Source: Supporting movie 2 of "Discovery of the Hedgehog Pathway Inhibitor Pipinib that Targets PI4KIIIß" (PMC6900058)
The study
The authors take a small molecule, Pipinib, that came out of a cell-based screen on Hedgehog signalling, and look for its target and mode of action. Part of the work asks whether it affects the membrane lipid phosphatidylinositol 4-phosphate (PI4P) in living cells.

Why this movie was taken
It is the solvent (DMSO) control for live imaging of PI4P with the compound. A mouse NIH/3T3 fibroblast expresses YFP-PH(FAPP1) (yellow), a sensor that binds PI4P through the PH domain of FAPP1. In these experiments the sensor is combined with a Golgi marker, GT-CFP, which is not displayed here, and sensor signal at the Golgi is compared with that in the cytosol. Single panel. The printed clock, read as min:s, runs from -10:05 to 16:20 relative to the addition, in 24 frames about 1.15 min apart; the label "DMSO" marks the treatment. Scale bar 10 µm.

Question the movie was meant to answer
Does the distribution or brightness of the PI4P sensor change over time before and after adding DMSO alone?

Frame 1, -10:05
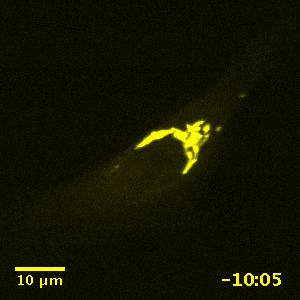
The fibroblast is holding a large, steady-looking pool of PI4P on its Golgi, where the lipid helps recruit coat adaptors and lipid-transfer proteins that sort and ship cargo. In mammalian cells generally, PI4-kinases, chiefly PI4KIIIβ and PI4KIIα, make Golgi PI4P, while the phosphatase Sac1 removes it, so the level reflects continuous turnover. The FAPP1 PH domain binds PI4P together with active Arf1, which biases it to the trans-Golgi (Arf1 requirement: PMC6567041). It exchanges with the cytosol, so a loss of either partner should release sensor from the Golgi and brighten the cytosol.

Here nearly all the visible YFP-PH(FAPP1) sits on a connected Golgi ribbon, with one long arm, a denser knot of short elements and a second arm. The arms curve around a dim area that is probably the nucleus, while the elongated cytoplasm holds only faint sensor. A few dim puncta lie apart from the ribbon. The one nearest the knot also carries the Golgi marker in the companion GT-CFP movie of this same cell, so it is probably a small Golgi element; the others could be post-Golgi carriers, endosomes or fragments. Roughly two fifths of the ribbon's core is at display saturation, so modest changes in its PI4P could be hidden.

This is the baseline, ten minutes before DMSO. The control asks whether solvent, handling or repeated illumination alone shifts the sensor between Golgi and cytosol.

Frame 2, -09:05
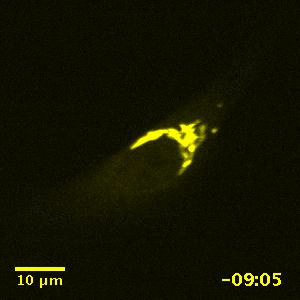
The Golgi keeps its PI4P pool while parts of its ribbon change within a minute, as expected of an organelle whose tubules and stacks are continually pulled along microtubules and fused or severed. The long arm and central knot still hold dense YFP-PH(FAPP1), but the outer elements of the knot and the tip of the second arm have dimmed, leaving that arm more beaded. The two losses probably differ in cause. In the GT-CFP movie of the same cell the outer elements dim along with the sensor, so those membranes have probably tilted or moved partly out of the focal plane. The second arm's tip loses about 30% of its sensor while its marker is unchanged, which suggests a local fall in PI4P or active Arf1, although the two channels may not share exactly the same focus. The cytosol is no brighter, but so small a release would be lost by dilution.

The whole ribbon has shifted about 1 µm, and the nearest punctum has moved with it. The farther punctum has shifted about 4 µm relative to the ribbon and now lies about 3 µm closer to the knot's punctum; if it is the same one, motor-driven transport is plausible, but one-minute sampling cannot confirm its identity. The punctum on the opposite side is no longer visible. All this precedes DMSO, so it sets the cell's spontaneous variation.

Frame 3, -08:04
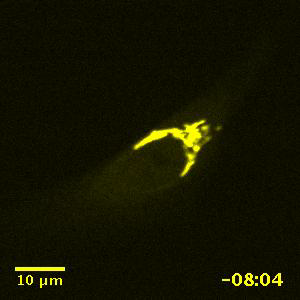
The Golgi's second arm again carries dense sensor out to its tip, where one minute ago it was dim and beaded. The sensor there rises by about half while the GT-CFP marker on the same membrane rises only slightly, so renewed PI4P or active Arf1 explains the return at least as well as membrane swinging back into focus. Turnover by PI4-kinases and Sac1 could in principle work this fast, though a small focus difference between channels could mimic it. A short projection from the central knot has also become brighter and better defined, probably a tubule or ribbon edge swinging into the focal plane. The outer knot elements remain mostly dim, so the regions vary independently.

The ribbon and the nearest punctum have moved together by about 1 µm, which fits whole-cell or stage drift better than transport of that punctum. It has also dimmed, and the farther punctum is gone, having left focus, lost sensor or joined other membranes. The cytosol remains faint, so the cell shows no visible net release of sensor before DMSO.

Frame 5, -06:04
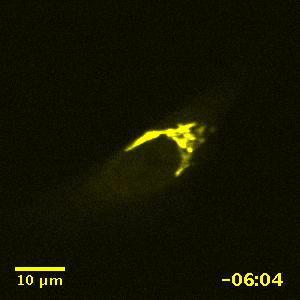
The Golgi still holds most of its visible PI4P along the ribbon, but the side bearing the second arm has lost signal while the long arm stays densely labelled. The middle of the second arm is now faint, the outer knot elements are dimmer and the nearby punctum is barely visible. That punctum had briefly brightened a minute earlier, so its earlier dimming was not a lasting loss. Because these neighbouring membranes faded together without brightening of the cytosol, this part of the Golgi has probably tilted or slipped out of focus again; a local fall in PI4P or active Arf1 remains possible.

The central knot first looked compact and now shows clearer gaps between its elements, consistent with shifting or spreading tubules and stacks, though the focal change could also expose gaps. Most of the 1–2 µm displacement came in the second minute, with ribbon and punctum moving in the same direction, again favouring cell or stage drift. Before DMSO, then, regional sensor brightness already varies considerably.

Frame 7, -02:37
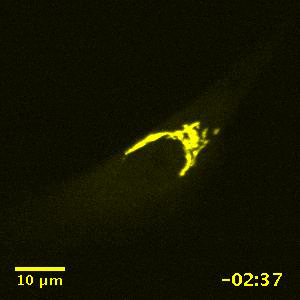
The Golgi again shows PI4P along its whole ribbon: the second arm is filled to its tip, the outer knot elements have sharpened into short tubule-like strands, and the neighbouring punctum has brightened. The recovery is gradual, with the second arm still patchy a minute ago. Over the same period the fibroblast's thin, tapering ends have become easier to follow and the long arm has narrowed. Such coordinated changes favour a shift in focal plane or cell height over local PI4P resynthesis, and weaken the earlier possibility that PI4P or active Arf1 had fallen there, though neither is excluded.

Some change is probably real remodelling. The long arm's tip has advanced about 1.4 µm away from the knot since -06:04 while the second arm has stayed in place, and its Golgi marker has advanced too, so the membrane itself is probably being drawn out along microtubules. The second arm now appears as a dense strand with finer side elements, and a faint speck lies just beyond the long arm's tip, perhaps a small carrier or a thin ribbon end. The cytosol remains faint, so shortly before DMSO the sensor still favours the Golgi.

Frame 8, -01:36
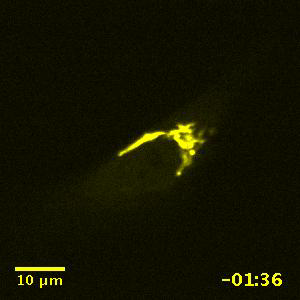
The Golgi is reshaping again just before DMSO, while its sensor pool stays largely in place. The second arm has faded to a diffuse strand, leaving a bright spot at its tip and a round body about 1 µm across beside the knot. That body is not new: a bright element has occupied the same place on the ribbon since the first minutes, looking round at -09:05, -08:04 and -06:04, and it carries the GT-CFP marker throughout. It is therefore a stable Golgi element that stands out when its neighbours dim, rather than a swelling, a detaching piece or a transport vesicle.

The link between the long arm and the knot has thinned, while the arm's tip has moved outward about 1.3 µm, roughly twice the shift of the second arm. After drift this is about 0.5 µm, and it continues a lengthening of about 2 µm since -08:04, seen in the Golgi marker as well, so microtubule-based stretching of the ribbon is likely, although continuity through the neck cannot be judged. The outer strands, the nearby punctum and the fibroblast's tapering ends dimmed together, and the second arm's marker faded with its sensor, favouring another focal shift over local PI4P loss. The cytosol shows no clear brightening, so there is no sign of substantial sensor release.

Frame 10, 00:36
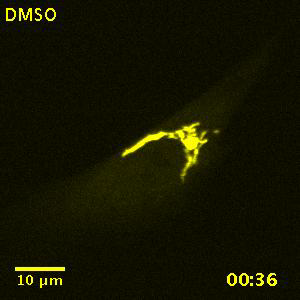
About half a minute after DMSO, the Golgi still holds its dense PI4P sensor pool, so solvent addition has caused no visible collapse. The outer strands and nearby punctum have sharpened again, while the fibroblast's tapering ends and faint cytoplasm have become easier to see. This repeats the pattern at -02:37, and the Golgi marker brightens too, so a focal or cell-height shift, perhaps from adding liquid, explains it better than sensor release. Because the ribbon is near saturation, a small release to the cytosol cannot be excluded.

The round body beside the knot keeps its place and now appears as a smaller node on a thin side strand of the second arm, so it remains part of the ribbon. The second arm has refilled along its shaft, but its bright tip has become a fainter, slightly longer taper. The long arm and knot moved together by roughly 1 µm, favouring drift over further stretching, and their link now shows separate elements. Such remodelling was already under way before treatment.

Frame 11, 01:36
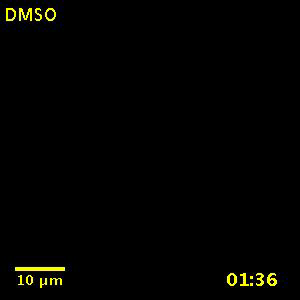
The fibroblast's PI4P cannot be read at this time point, because the Golgi, the cytosol and even the faint background have all gone to zero together. Losing PI4P or active Arf1 would move YFP-PH(FAPP1) off the Golgi and into the cytosol, where the same sensor would still fluoresce. Bleaching, cell detachment or a focal jump should also leave some residual haze or camera background. A blank or unexposed image is therefore far more likely than a biological response, perhaps from an interruption around the solvent addition, though the movie does not show the cause.

The last evidence on the cell is the intact, densely labelled ribbon one minute earlier. This gap leaves a brief early effect of DMSO untested. The next readable image can show whether the Golgi still holds its sensor, but not whether the pool dipped and recovered in between.

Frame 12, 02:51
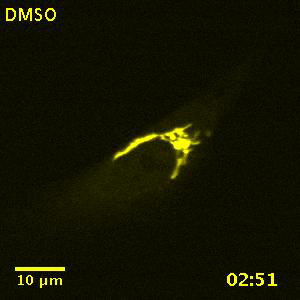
The Golgi still carries its dense PI4P pool nearly three minutes after DMSO, with the long arm, knot and second arm all holding YFP-PH(FAPP1). The return of the same ribbon layout together with the cytosolic haze confirms that the blank image was an acquisition gap, since sensor release could not have hidden the cytosolic pool as well. A brief dip and recovery during the gap remains untested, but the solvent has caused no sustained loss of PI4P or active Arf1 large enough to see.

Fine strands 1–2 µm long project from the outer side of the knot, probably trans-Golgi tubules or ribbon edges. The link to the long arm is still thin and split into small elements, and the second arm joins the knot through narrow strands around a gap. This fits the remodelling seen before treatment. The cytoplasm remains far dimmer than the Golgi, though saturation could mask a modest shift.

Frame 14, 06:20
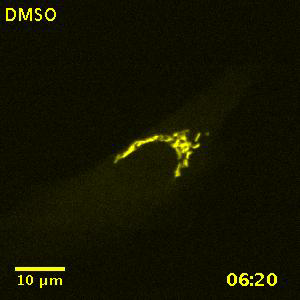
The Golgi keeps its PI4P sensor on the same arm–knot–arm ribbon six minutes after DMSO, but it now carries visibly less of it. The ribbon looks thinner and less saturated, the knot resolves into looped strands and the long arm into parallel ones. Nearly all the change fell between 03:51 and 06:20. Over that pause the sensor on the Golgi dropped by about a quarter, while the GT-CFP marker on the same membranes fell by only about 4%.

A focal or cell-height shift toward the flatter, spread part of the fibroblast did occur: the outer rods and nearby punctum sharpened, the knot's upper projection faded, and the tapering ends became easier to see. It cannot be the whole explanation, because the marker did not dim with the sensor. A partial loss of PI4P or active Arf1, YFP bleaching, or a focus difference between channels after the pause could each contribute. A similar step appears before any compound in the separate Pipinib-experiment cell, also across a pause, so it need not be a response to DMSO. The cytosol shows no clear brightening to indicate sensor release.

The thin link to the long arm is now a broader band of strands, which argues against lasting severing there. The second arm has become more segmented and its tip blunter, so some remodelling probably continues.

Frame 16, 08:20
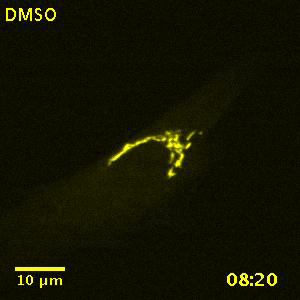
The Golgi keeps its PI4P sensor eight minutes after DMSO at about the reduced level seen at 06:20, with its ribbon still showing as separate strands. The second arm changes most. Its tip was joined to the shaft by a narrow strand at 07:21 and now appears as a nearly isolated bright element, while the shaft has divided into two strands around a wider gap. The tip is not clearly severed: a thin neck of sensor well above the cytosol remains, and the GT-CFP marker shows membrane running from shaft to tip. The arm has therefore more probably thinned at this neck, perhaps by pulling along microtubules, than undergone scission. The tip still holds dense YFP-PH(FAPP1), so its membrane has not lost its PI4P or active Arf1.

The long arm's parallel strands have drawn into one narrower line, by bundling or by turning edge-on, and an outer rod has lengthened or tilted toward the punctum. Arm tips and punctum moved together by 1.1–1.3 µm, mostly in the first minute, so drift accounts for that displacement. The cytosol has not brightened, and the ratio of sensor to Golgi marker is unchanged over these two minutes, so there is no further net loss of sensor from the Golgi.

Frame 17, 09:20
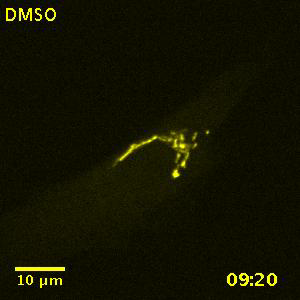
The Golgi holds less PI4P sensor nine minutes after DMSO, and the loss is uneven. In one minute the sensor on the ribbon falls by nearly a quarter while its GT-CFP marker falls by only about 4%. The knot, its outer rods, the link and the far end of the long arm lose sensor, yet their marker stays nearly as bright. Meanwhile the second arm's tip has rounded into a dense body about 1.5 µm across, and the punctum has roughly doubled its sensor with little change in marker. Bleaching should dim all these membranes, and simple defocus should dim the marker too. A shift of PI4P or active Arf1 between parts of the Golgi is therefore plausible, though a slight focus difference between the two channels could imitate it. The cytosol shows no clear brightening.

The tip may be rounding up or folding until it is seen end-on. A faint strand still links it to the shaft, and the Golgi marker is continuous there, so scission is not supported. Ribbon and rods shifted together by about 1 µm, consistent with drift. The punctum moved only about 0.3 µm beyond that, too little to call independent transport.

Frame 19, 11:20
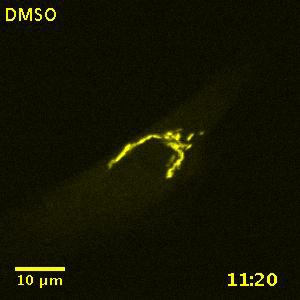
The Golgi regains part of its PI4P sensor by eleven minutes after DMSO and again shows it along a continuous-looking ribbon. The long arm's far end and the knot brightened first, then the link and second arm filled in. The sensor rises by about a third and the GT-CFP marker by about a seventh, so some of the recovery is probably focus or tilt and some may be renewed PI4P or active Arf1. Bleaching cannot reverse like this. The recovery is incomplete, however: the marker is back to its 03:51 level, while the sensor remains about a quarter below it, roughly where it stood at 06:20. The cytosol is faint throughout, so the missing sensor has not visibly collected there; bleaching or an optical change could account for the lasting part.

The second arm's rounded tip first lost bulk while its neck stayed narrow, then appeared joined to the shaft by a dense strand as the parallel inner strand faded. The marker shows the same membrane filling out, which fits thickening of the existing neck.

Ribbon, rods and punctum shifted together by about 1 µm, nearly all in the second minute, consistent with drift. The punctum dimmed in that minute in both sensor and marker while the rods stayed bright, perhaps because it lies at a different height.

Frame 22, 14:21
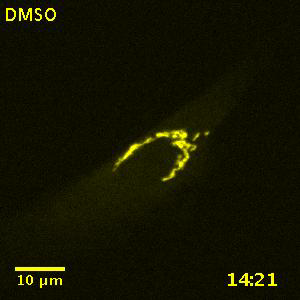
The Golgi is extending its second arm while keeping its PI4P pool, fourteen minutes after DMSO. The arm's blunt end has become a thin, curved taper that reaches about 2 µm farther toward the long arm's tip, about 1.4 µm of it between 12:20 and 13:21, and then holds that position relative to the ribbon. The GT-CFP marker extends with it, so the Golgi membrane itself is involved rather than sensor spreading along a strand already in view. Motor-driven pulling on a membrane tubule along a microtubule fits this pace and the thinning tip. An existing end tilting into the focal plane could look similar, but drift could not: the ribbon, rods and punctum shifted together by about 1 µm in the opposite direction during the last minute.

The extended tip stays densely labelled and joined to its shaft. The knot briefly fused into one dense patch, then reopened into looped strands, so its crowding was reversible. The cytosol remains faint, giving no sign of sustained sensor release in solvent alone; remodelling continues much as it did before treatment.

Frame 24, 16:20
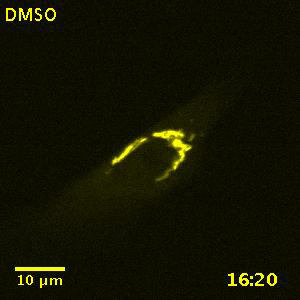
The Golgi still concentrates its PI4P sensor sixteen minutes after DMSO, but the membranes at its edges have faded while its core stays dense. The second arm's end has dimmed without retracting, the long arm's thin taper has shrunk to a faint speck, and the punctum has almost disappeared. The GT-CFP marker fades at the second arm's end and the punctum, and the fibroblast's tapering ends also look weaker while the knot has become denser. A focal shift away from the flatter cytoplasm therefore explains this better than PI4P loss, although a small local fall remains possible.

The knot's two halves crowded together, then separated into an upper bar and a lower dense patch, while a gap opened in the link to the long arm, in marker as well as sensor. Severing is possible, but earlier gaps refilled. Ribbon and outer elements shifted together by about 1 µm in the last minute, favouring drift.

Across the readable images, the control shows remodelling and local brightness changes before and after DMSO, and no visible accumulation of sensor in the cytosol. It is not flat, however. Relative to the Golgi marker, the sensor declined slowly before DMSO, dropped further by 06:20 and only partly recovered, ending about a third below its starting ratio in unsaturated parts of the ribbon. Bleaching, optical changes and a real partial fall in PI4P or active Arf1 cannot be told apart in this single cell.

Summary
Golgi PI4P is set by turnover: in mammalian cells generally, PI4-kinases make it and Sac1 removes it. The FAPP1 PH domain binds PI4P together with active Arf1 and exchanges with the cytosol, so loss of either partner should release the sensor from the Golgi. From -10:05 this fibroblast concentrated YFP-PH(FAPP1) on an arm–knot–arm Golgi ribbon beside the probable nucleus, with only a faint cytosolic pool. The companion GT-CFP movie shows the Golgi marker in the same cell at the same times, which helps to separate focus from sensor loss. Before DMSO, one side of the ribbon faded at -06:04 and refilled by -02:37 in both channels, so focus probably dominated there, whereas the second arm's tip lost and regained sensor at -09:05 to -08:04 with little change in marker. The long arm also lengthened by about 2 µm. The ribbon was still dense at 00:36; the blank image at 01:36 was an acquisition gap, and the same layout returned at 02:51. Between 03:51 and 06:20 the Golgi's sensor fell by about a quarter with almost no change in marker. It was weakest at 09:20 and partly recovered by 11:20. The second arm extended about 2 µm between 11:20 and 14:21, about 1.4 µm of it between 12:20 and 13:21. At 16:20 the core was dense and the edges dimmer.

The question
The sensor stays mainly on the Golgi before and after DMSO, and the cytosol never visibly gains it. In the Pipinib movie, by contrast, nearly all the Golgi signal is lost within about seven minutes and the cytosol brightens by about 30%, so a release of that size would have been seen here. Brightness is less constant. Relative to the Golgi marker, sensor declined slowly before DMSO, at roughly 2% per minute, dropped by a further quarter at 06:20 and again at 09:20, then recovered in part. At 11:20 the marker matches its 03:51 level while the sensor is still about a quarter lower, and the final ratio is about a third below the start. Focus alone does not explain this, because the marker did not dim to match. YFP bleaching, an optical change across the imaging pause, or a real partial fall in PI4P or active Arf1 could. A similar step before any compound in the Pipinib cell argues against a specific DMSO effect. The movie answers clearly against a large, lasting release into the cytosol, but not for a steady baseline. Display saturation hides the full size of the changes, the 01:36 gap leaves a brief early response untested, and this is one cell.

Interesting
1. The fall in sensor at 06:20–09:20 was uneven: at 09:20 knot and rods lost sensor at nearly constant marker while the second arm's tip and the punctum stayed bright or gained it. A redistribution of PI4P or active Arf1 is plausible, and a focus difference between channels is the main alternative. Elsewhere, Golgi FAPP1-PH signal falls and often oscillates after PI4KIIIβ inhibition (PMC11099152), so such swings can occur, though no inhibitor was added here. Unsaturated Z-stacks in both channels, with untreated and DMSO-treated cells compared, would separate these; an Arf1-independent sensor such as P4M would help to tell PI4P from Arf1.

2. The second arm's tip looked nearly severed at 08:20–09:20, but the Golgi marker stayed continuous through a thin neck, so scission is unlikely. Its later extension appears in both channels and could be motor-driven pulling of a tubule. Faster volumetric imaging with a microtubule marker, mild nocodazole and photobleaching of the tip would test pulling and membrane continuity.

3. The nearest punctum carries the Golgi marker and stayed within about 0.5 µm of its place relative to the ribbon, so it is probably a tethered Golgi element. One farther punctum apparently shifted about 4 µm relative to the ribbon in a minute and could be a carrier or endosome, but its identity is uncertain. Second-scale imaging with TGN46 and Rab markers could identify and track these bodies.

